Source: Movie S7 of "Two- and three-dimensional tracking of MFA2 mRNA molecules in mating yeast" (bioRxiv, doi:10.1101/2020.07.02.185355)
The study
The authors film granules of MFA2 mRNA, which encodes the mating pheromone a-factor, in living budding yeast (Saccharomyces cerevisiae) treated with α-factor. This pheromone makes cells grow a mating projection, the shmoo. They track granules in 2D and 3D and ask what governs their movement.

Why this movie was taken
It tests the role of the actin-based motor Myo4p. The cells are myo4Δ mutants, treated with 3 nM α-factor for 2 h. MFA2 mRNA carries U1A-binding sites and is seen through U1A-GFP, shown here in white on black; bright spots are labelled mRNA granules. Single panel, 2D fluorescence microscopy, about 0.055 s per frame for about 28 s; many file frames may be duplicates. Scale bar 3 µm, clock at bottom left. The colour bar at bottom right codes time for track overlays; a small yellowish marker sits on one granule, apparently the tracked one. The shmoo and cell outline are not labelled.

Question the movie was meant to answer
How do MFA2 mRNA granules move, and where do they go, in pheromone-treated cells lacking Myo4p?

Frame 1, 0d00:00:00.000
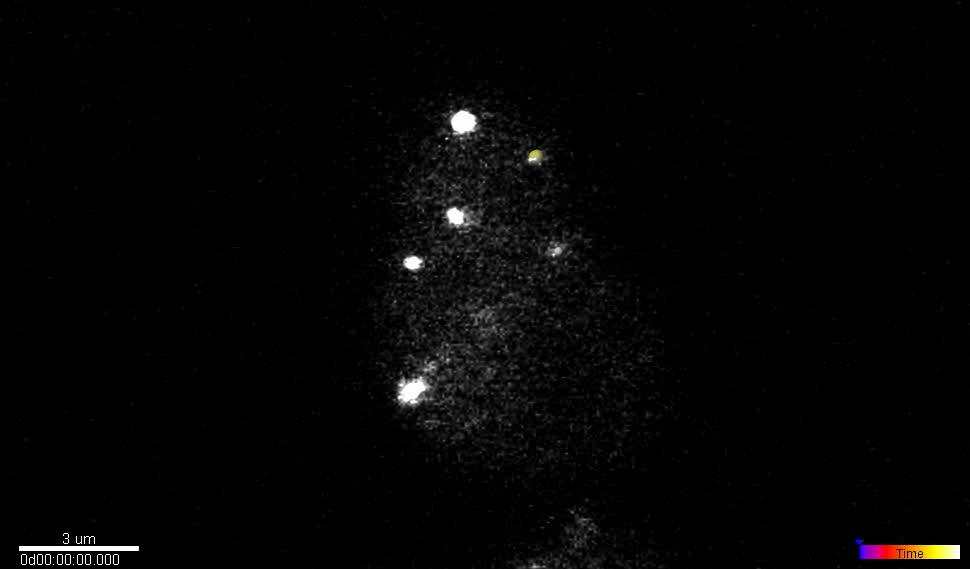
This is a MATa yeast cell that has sensed α-factor. Receptor and MAP-kinase signalling arrest such cells in G1, and Cdc42-polarised actin cables direct growth into a shmoo. The cell also transcribes MFA2, whose mRNA encodes a-factor, the signal to its partner. Earlier work found that MFA2 mRNA gathers in granules related to P-bodies, some of which reach the shmoo, where local translation could favour secretion toward the mate. In budding cells, Myo4p hauls mRNAs such as ASH1 along actin cables through the adaptors She2p and She3p. Deleting MYO4 asks whether MFA2 granules need that motor, or can travel by diffusion, cytoplasmic flow or another carrier.

After 2 h in pheromone, the mutant still packages MFA2 mRNA into about six discrete granules. Faint U1A-GFP, probably mostly unbound protein, fills a body that narrows toward one end, likely the shmoo. The brightest compact granule and the smaller tracked one, about 2 µm apart, already lie in this narrow end; others sit midway, and one large granule lies by the side of the broad body. Brightness differences may reflect mRNA content or focal depth. Granules can therefore occupy the probable shmoo without Myo4p, but one frame cannot show how they arrived or whether they stay.

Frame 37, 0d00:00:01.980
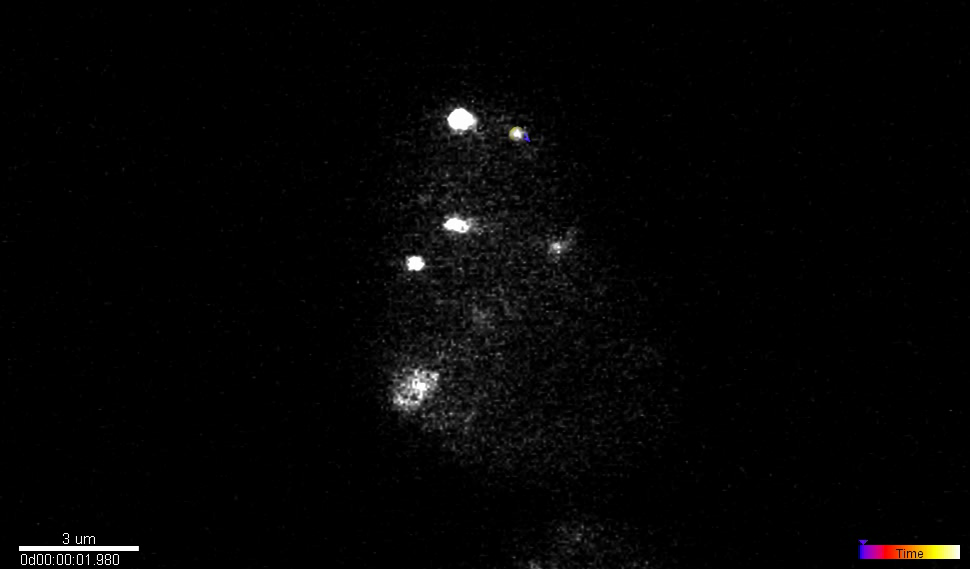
The mutant's granules still move without Myo4p, and they move independently of one another. The tracked MFA2 granule travels about 0.7 µm in 2 s. It barely shifts at first, then edges toward the narrow end, and finally steps sideways toward the brightest granule, closing the gap from about 2 to 1.5 µm. The brightest granule and the nearest pair deeper in the cell shift only about 0.2 µm or less, so drift of the whole cell cannot explain this.

The uneven, turning path averages under 0.4 µm/s, well below the roughly 3 µm/s of Myo2p-driven secretory vesicles (PMC9671497). Myo4p's own mRNA cargo has been reported to move at only a few tenths of a µm/s, however, so speed alone excludes little; the pauses and turns are better evidence for diffusion of a small particle in crowded cytoplasm. In dividing cells, P-bodies likewise stay mobile and diffusive in myo4Δ mothers and lose only their transport to the daughter (PMC4053424). Larger or tethered granules would move less.

The large granule beside the broad body becomes wider, dimmer and mottled, probably because it is leaving the focal plane; loosening of the granule or a cluster separating cannot be excluded.

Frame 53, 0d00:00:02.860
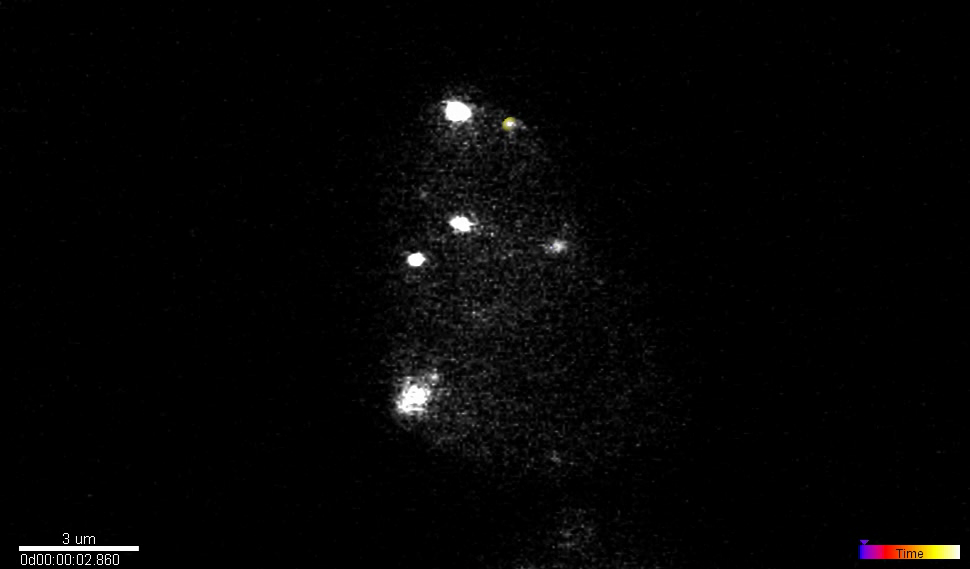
The tracked MFA2 granule keeps advancing within the probable shmoo, but slowly: about 0.3 µm in 0.9 s, partly toward the tip and partly toward its bright neighbour, much the same direction as before. It pauses, makes a small step tipward, then drifts sideways. The neighbour shifts about 0.2 µm tipward, much of it during that same step, while the midway granules move 0.1 µm or less. The pair may therefore share a local cytoplasmic movement or a common support, although one coincidence cannot establish either.

Their separation widens slightly before closing to about 1.3 µm, so they are not rigidly linked. Without Myo4p, nothing here resembles a sustained, fast run. Because the granule has not yet turned back, confinement is not shown either; free diffusion, or diffusion with a weak bias toward the tip, fits equally well.

The large granule beside the broad body regains a brighter, denser core but stays mottled. This favours a change in focal depth over irreversible disassembly, although a loose cluster rearranging would look similar.

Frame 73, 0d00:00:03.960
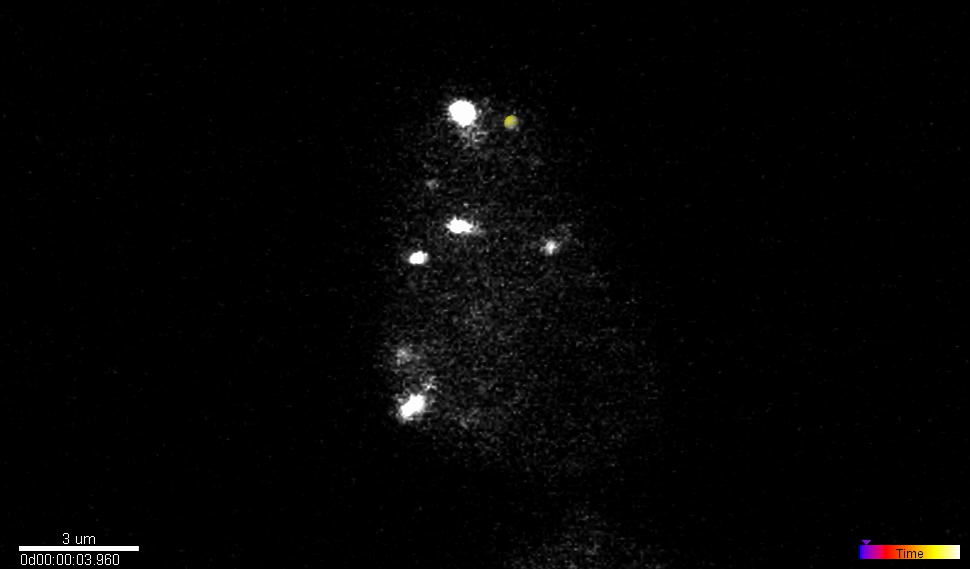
The large MFA2 body beside the broad end now looks more like a loose cluster than a single granule. It spreads and dims briefly, then its main part sharpens into a compact core and shifts about 0.2 µm rearward while a faint satellite appears and draws away along the cell side, ending about 1.3 µm tipward. This gives more weight to cluster separation than my last note did. The satellite could be a small granule diffusing away or one rising into focus, and one 2D plane cannot distinguish fission from two granules that merely overlapped.

The tracked granule pauses in the probable shmoo. It steps about 0.25 µm away from its bright neighbour, then drifts back, with a net shift below 0.1 µm in 1.1 s; the marker increasingly hides its signal. The midway pair barely moves, and the fainter granule opposite shifts only about 0.1 µm. Without Myo4p, granules near the tip stay there for these few seconds, perhaps held by crowding or weak tethering.

A dim speck also jitters near the rear edge at about 2.9 to 3.4 s and then fades. It is probably a small granule crossing the focal plane, so the cell holds more granules than the six obvious ones.

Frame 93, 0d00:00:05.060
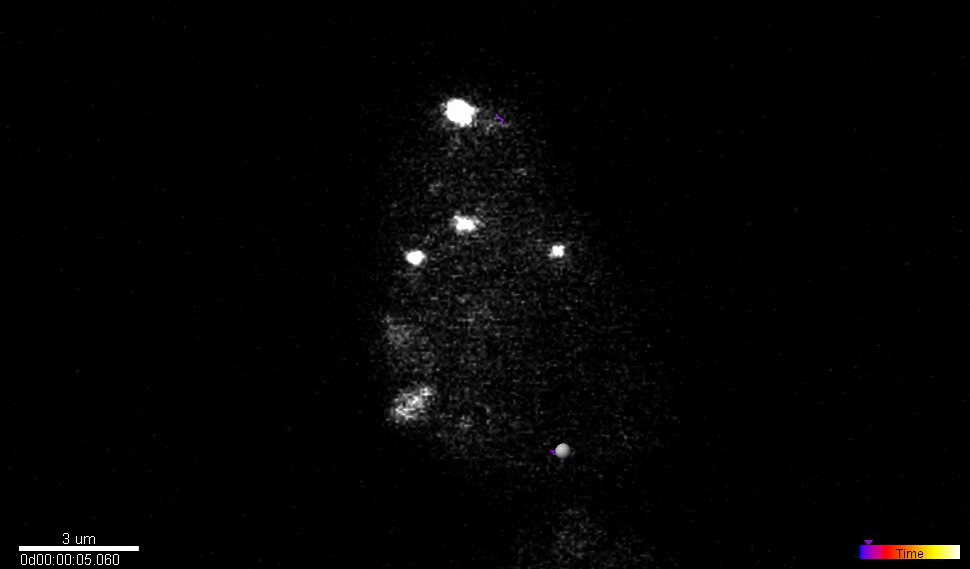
The mutant's tracked MFA2 granule moves on toward its bright neighbour and is then lost, still within the probable shmoo. It holds position, steps sideways so that the gap shrinks from about 1.25 to 0.9 µm, pauses, and has no distinct spot by about 4.9 s. Since the start it has gained about 1.4 µm along the tapering side of the cell, near 0.3 µm/s with only small setbacks. That is roughly twice what free diffusion at its step size would typically give, so a weak bias or slow carrier stays possible beside chance. Loss within roughly 0.2 s is too fast for mRNA decay. Diffusion out of the focal plane is most likely, though the neighbour's glare could hide a merger.

The satellite by the broad body moves another 0.5 µm tipward, then hovers and blurs. Its path since it parted from the cluster was nearly straight, about 1 µm in 1.5 s, yet it stops well short of the shmoo. Its larger partner stretches and ends dim and mottled, as a loose cluster drifting in depth would. The fainter granule opposite moves 0.2 µm outward and rearward as it sharpens. A second marker appears near the rear edge, where a dim speck had flashed at 4.4 s; it probably follows that small granule, although the marker hides whatever lies beneath it. Without Myo4p, there is still no sustained fast run.

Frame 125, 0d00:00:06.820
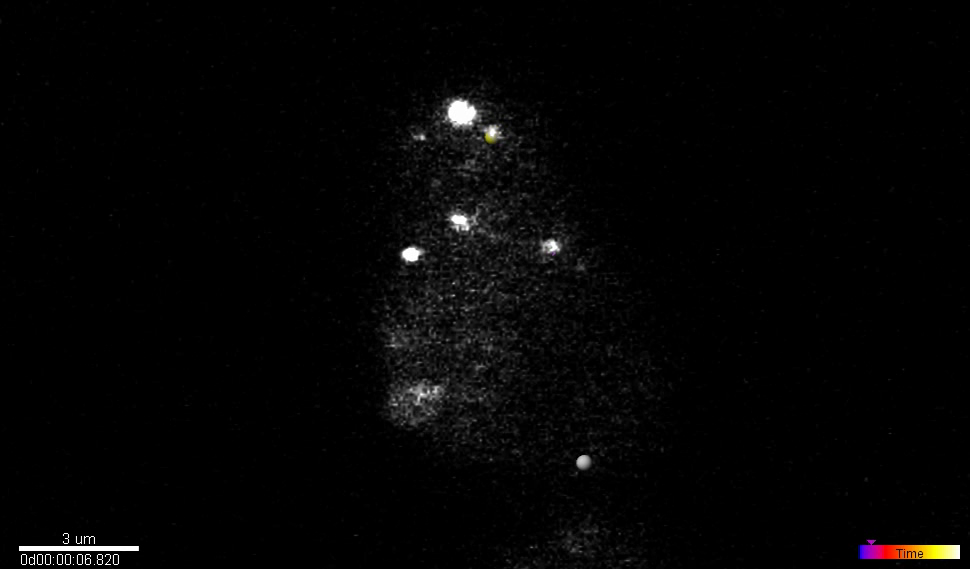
A small MFA2 granule is again visible in the probable shmoo. It emerges at about 6.5 s beside the brightest granule, roughly 0.4 µm from where the tracked one vanished 1.6 s earlier. It is probably the same particle returning to focus, which favours excursion in depth over merger, although the gap in the track leaves its identity unproven. If it is the same one, the granule stayed near the tip without Myo4p. A faint speck also appears on the other side of the brightest granule, which itself hardly moves and may be tethered or simply too large to diffuse far.

The granule across the cell blurs, then partly sharpens, with a net shift near 0.2 µm, as expected for confined motion in three dimensions. The large cluster condenses briefly before spreading into a dim patch, and its satellite nearly fades; both probably drift out of focus. The rear marker slides about 0.6 µm along the cell edge, but no granule is resolved beneath it, so it cannot establish transport.

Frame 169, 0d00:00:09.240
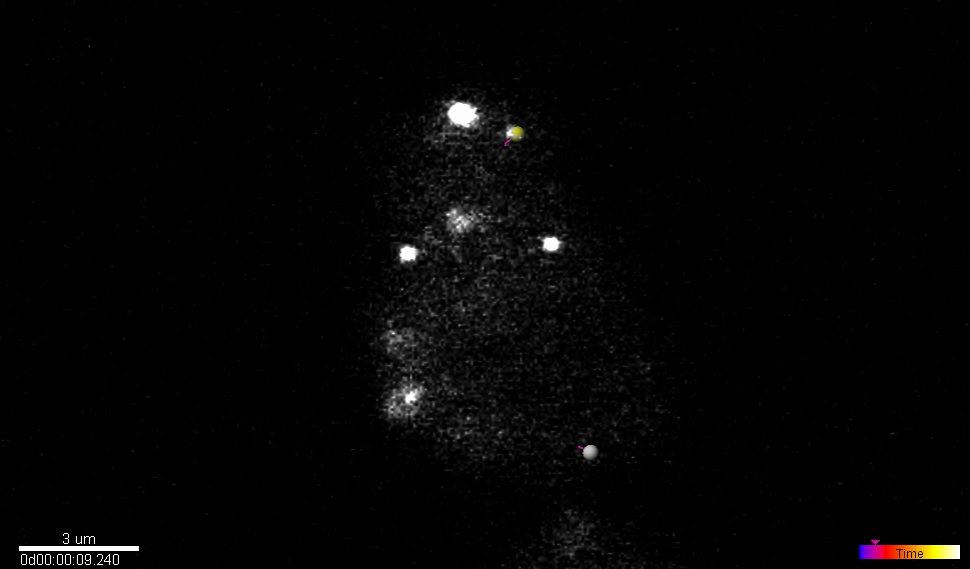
The tracked MFA2 granule wanders back and forth within a small part of the probable shmoo, as expected for confined diffusion without Myo4p. It moves away from the brightest granule until the gap is about 1.3 µm, swings back to about 0.9 µm by 8.0 s, dims to a faint smear near 8.4 s, then reappears and moves out to about 1.3 µm again. A directed run should not reverse like this, although a brief carrier-driven step within it can't be excluded. The fade and nearby return strengthen the case that its earlier loss was an excursion in depth.

Other granules probably shift in depth independently: the one across the cell sharpens and brightens while the midway one, deeper than the tip pair, blurs, yet both barely move laterally. Opposite changes argue against a shift of the whole cell in focus. The large cluster stays diffuse, then regains a compact core within its halo, and its satellite patch is faintly visible again, so neither has been permanently lost. The speck beside the brightest granule disappears, probably also out of focus.

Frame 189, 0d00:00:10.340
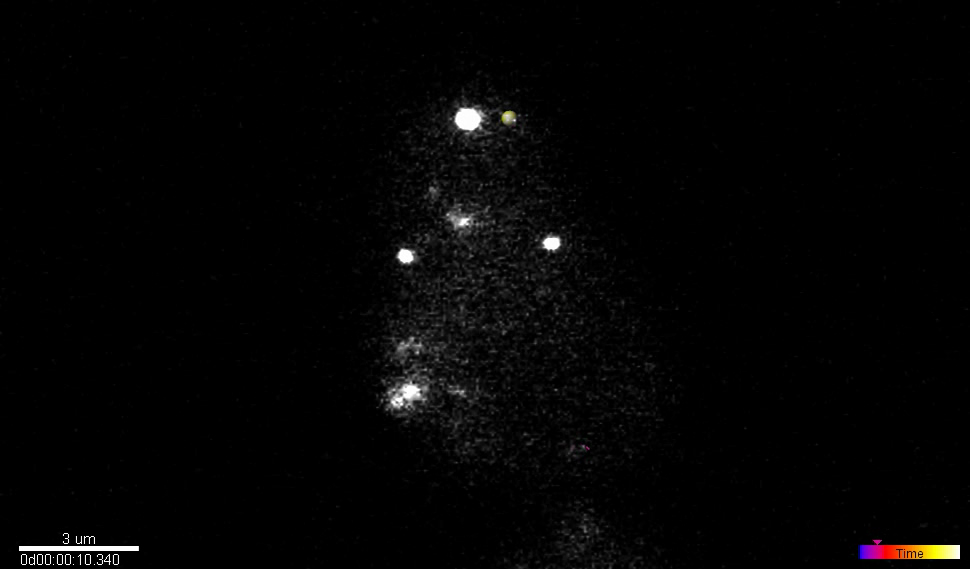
The tracked MFA2 granule still moves like a confined, diffusing particle in the probable shmoo without Myo4p. It jiggles in place, makes one quick tipward step of about 0.3 µm near 9.7 s, then creeps only slightly further before dimming again beneath its marker. The step briefly reaches roughly 2 µm/s, so a short carrier-driven pull is possible. But it does not continue, and diffusion can produce a jump of this size.

The brightest granule meanwhile creeps about 0.2 µm in nearly the opposite direction, and the gap narrows from about 1.35 to 1.0 µm. These opposing movements weaken my earlier suggestion that the pair shares a local flow or support.

Deeper in the cell, the blurred midway granule regains a sharp core by about 10 s, probably by returning to focus, and the large cluster ends brighter and denser. The two compact granules on either side barely shift. The rear marker drops out from about 9.9 s, and no speck stands out where it was; its granule is either very dim or out of focus.

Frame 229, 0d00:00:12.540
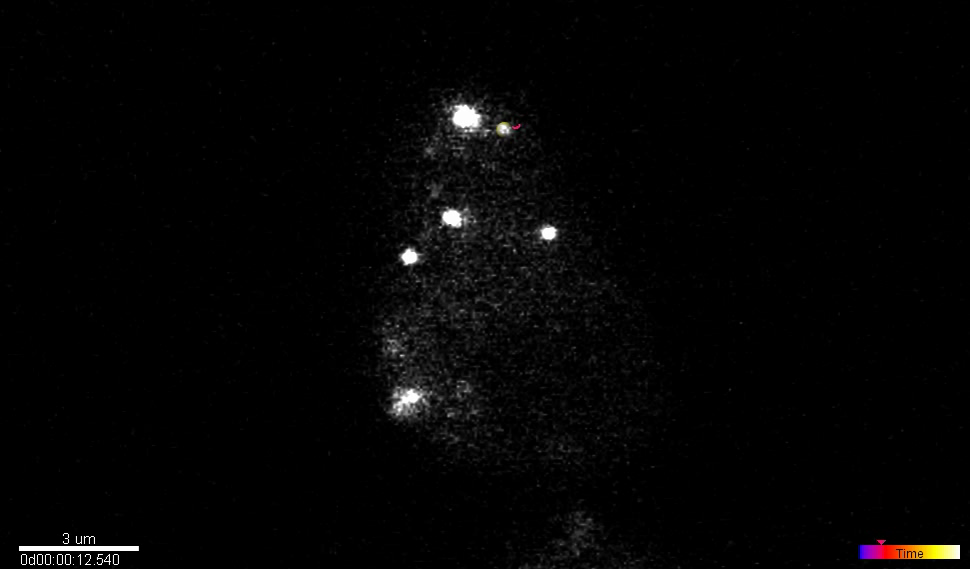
Without Myo4p, the tracked MFA2 granule keeps exploring the same small part of the probable shmoo, reversing rather than progressing. It moves to about 0.9 µm from the brightest granule by 11.1 s, out to about 1.3 µm by 12.1 s, then makes a step of nearly 0.4 µm back to about 1.0 µm. Having now swung over much the same range repeatedly since it reappeared, it is probably held by crowding, the nearby cell edge or a loose tether.

The granule across the cell instead creeps about 0.25 µm tipward at roughly 0.1 µm/s, while its counterpart at the opposite edge barely shifts. This slow drift could be chance diffusion or local flow, and nothing in it points to a motor. The midway granule moves sideways by about 0.15 µm as it sharpens, probably settling into focus.

The large cluster spreads, condenses near 12.2 s and regains its halo, so its loosening remains reversible. The rear marker returns at about 10.5 s, wanders for a second and drops out again; whatever it follows is too dim to check.

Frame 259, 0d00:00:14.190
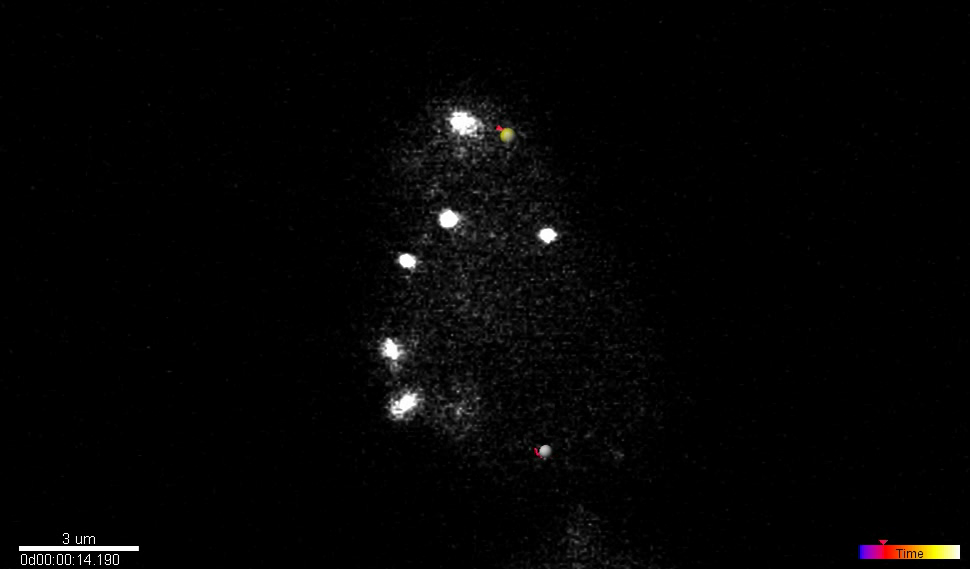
Without Myo4p, the satellite beside the large cluster proves to be a substantial MFA2 granule. A hazy patch lingers at the cell side, brightens at about 13.9 s, and by 14.2 s has sharpened to nearly the cluster's brightness, 1.4 µm away. Brightening almost in place fits a granule rising into focus better than new assembly. It also weakens the idea that a small fragment broke off the cluster, though an earlier separation remains possible. The cluster itself spreads, then tightens into an elongated core, while the brightest granule near the tip becomes mottled; they are probably moving in depth independently.

The tracked granule again reverses, its gap from the brightest granule going from 1.0 to 1.1, then 0.8, then 1.2 µm, and it is finally hidden under its marker. The midway granules shift only about 0.1 µm, roughly together and rearward, so slight cell drift is likelier than transport. The rear track restarts, wanders and turns back, still without a resolved granule.

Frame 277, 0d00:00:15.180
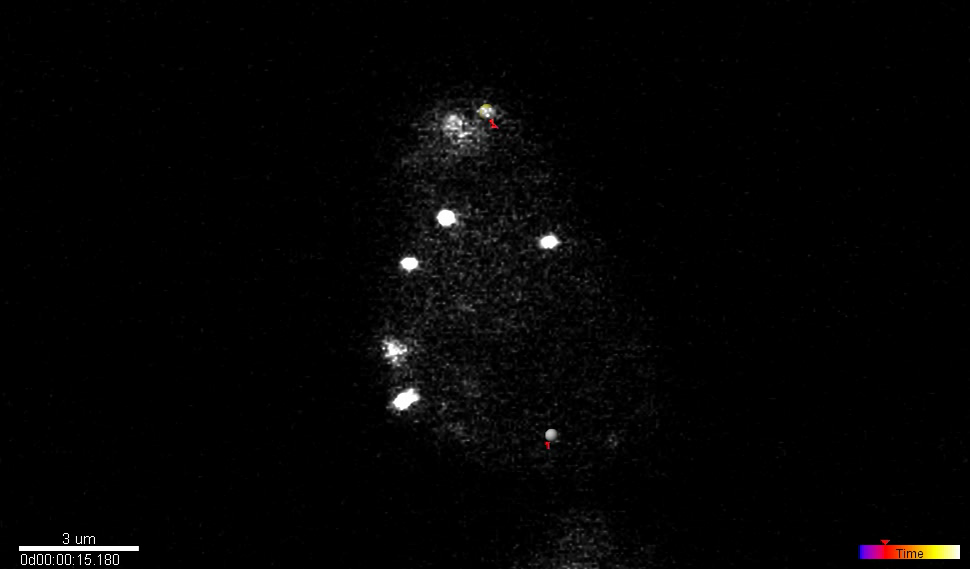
Without Myo4p, the tracked MFA2 granule makes its fastest excursion so far, toward the tip. It hovers at first, then from about 14.4 s moves toward the end of the probable shmoo in successive small steps without reversing, covering about 0.8 µm in all and closing to about 0.9 µm from the brightest granule. The move lasts less than 1 s. A short pull by another carrier, such as Myo2p, is possible, but a random walk with this granule's step size should produce one 1 s excursion of about this length in a track this long. The midway granules stay almost still, so the cell itself is not moving.

The granule across the cell creeps about 0.2 µm rearward, undoing much of its earlier tipward drift, which favours chance motion over sustained local flow. The brightest granule spreads into a dim, mottled patch and the satellite loosens too, while the large cluster sharpens into a dense core. These opposite changes again fit independent movement in depth. The rear track shifts with no resolved granule.

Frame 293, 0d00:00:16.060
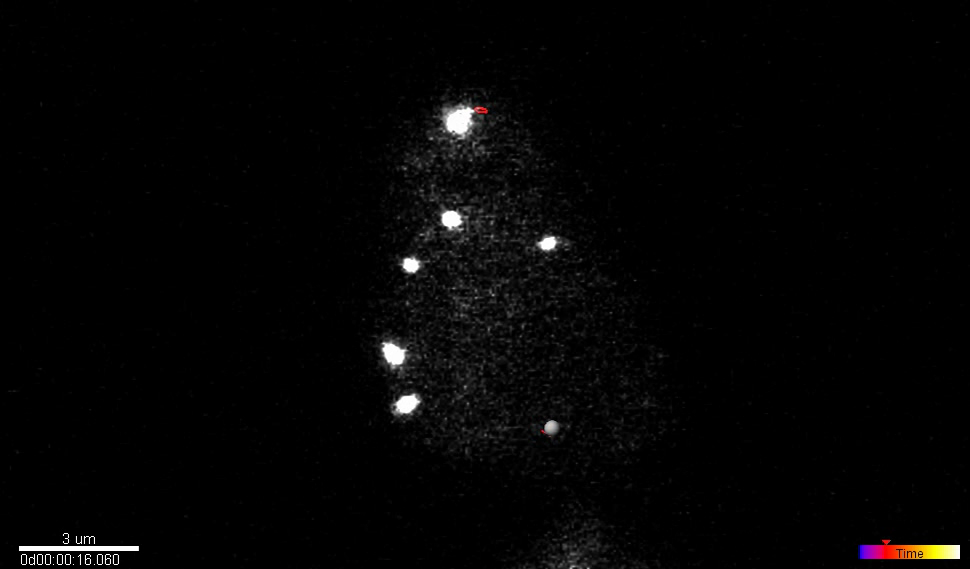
Without Myo4p, the tracked MFA2 granule's tipward excursion stops near the end of the probable shmoo instead of becoming a sustained run. The granule hovers until about 15.6 s, then steps roughly 0.25 µm sideways toward the brightest granule, narrowing the gap from 0.9 to about 0.6 µm, and is no longer resolved by about 15.9 s. This favours a random-walk fluctuation, or a brief pull that ended, over continuous transport. The brightest granule now has a shoulder on the side where the tracked one was last seen, so the two probably overlap in projection; temporary contact or fusion can't be excluded.

The brightest granule and the satellite both condense from diffuse patches into bright cores, probably returning to focus. Because they sharpen together, a small shared focal shift may contribute, which weakens my case that all depth changes are independent. The other granules shift only about 0.1 µm or less, mostly rearward, as slight cell drift would produce. The rear track vanishes and restarts without a resolved granule.

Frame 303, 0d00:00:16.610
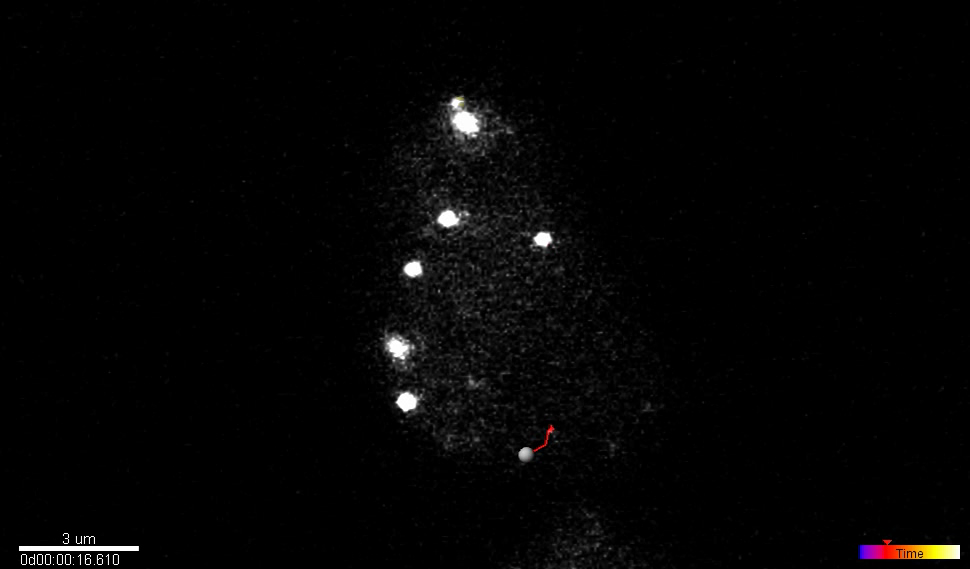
Without Myo4p, the tracked MFA2 granule and the brightest one probably passed each other near the shmoo tip rather than fusing. The brightest granule stays a single bright body until about 16.5 s, when it elongates toward the tip. By 16.6 s a small, marked granule is resolved there, about 0.5 µm from it and 0.6 µm from where the tracked one was lost, now on the tipward side. The simplest reading is that one particle diffused above or below its neighbour. A brief contact followed by release, or a different small granule appearing, remains possible.

The satellite granule becomes looser while the large cluster rounds up into a compact core. These opposite changes restore some weight to independent movement in depth over a shared focal shift. The other granules move less than 0.2 µm in differing directions, as local jiggling would produce. The rear track suddenly jumps about 0.9 µm with no resolved granule, so it is probably a tracking error, not a motor run.

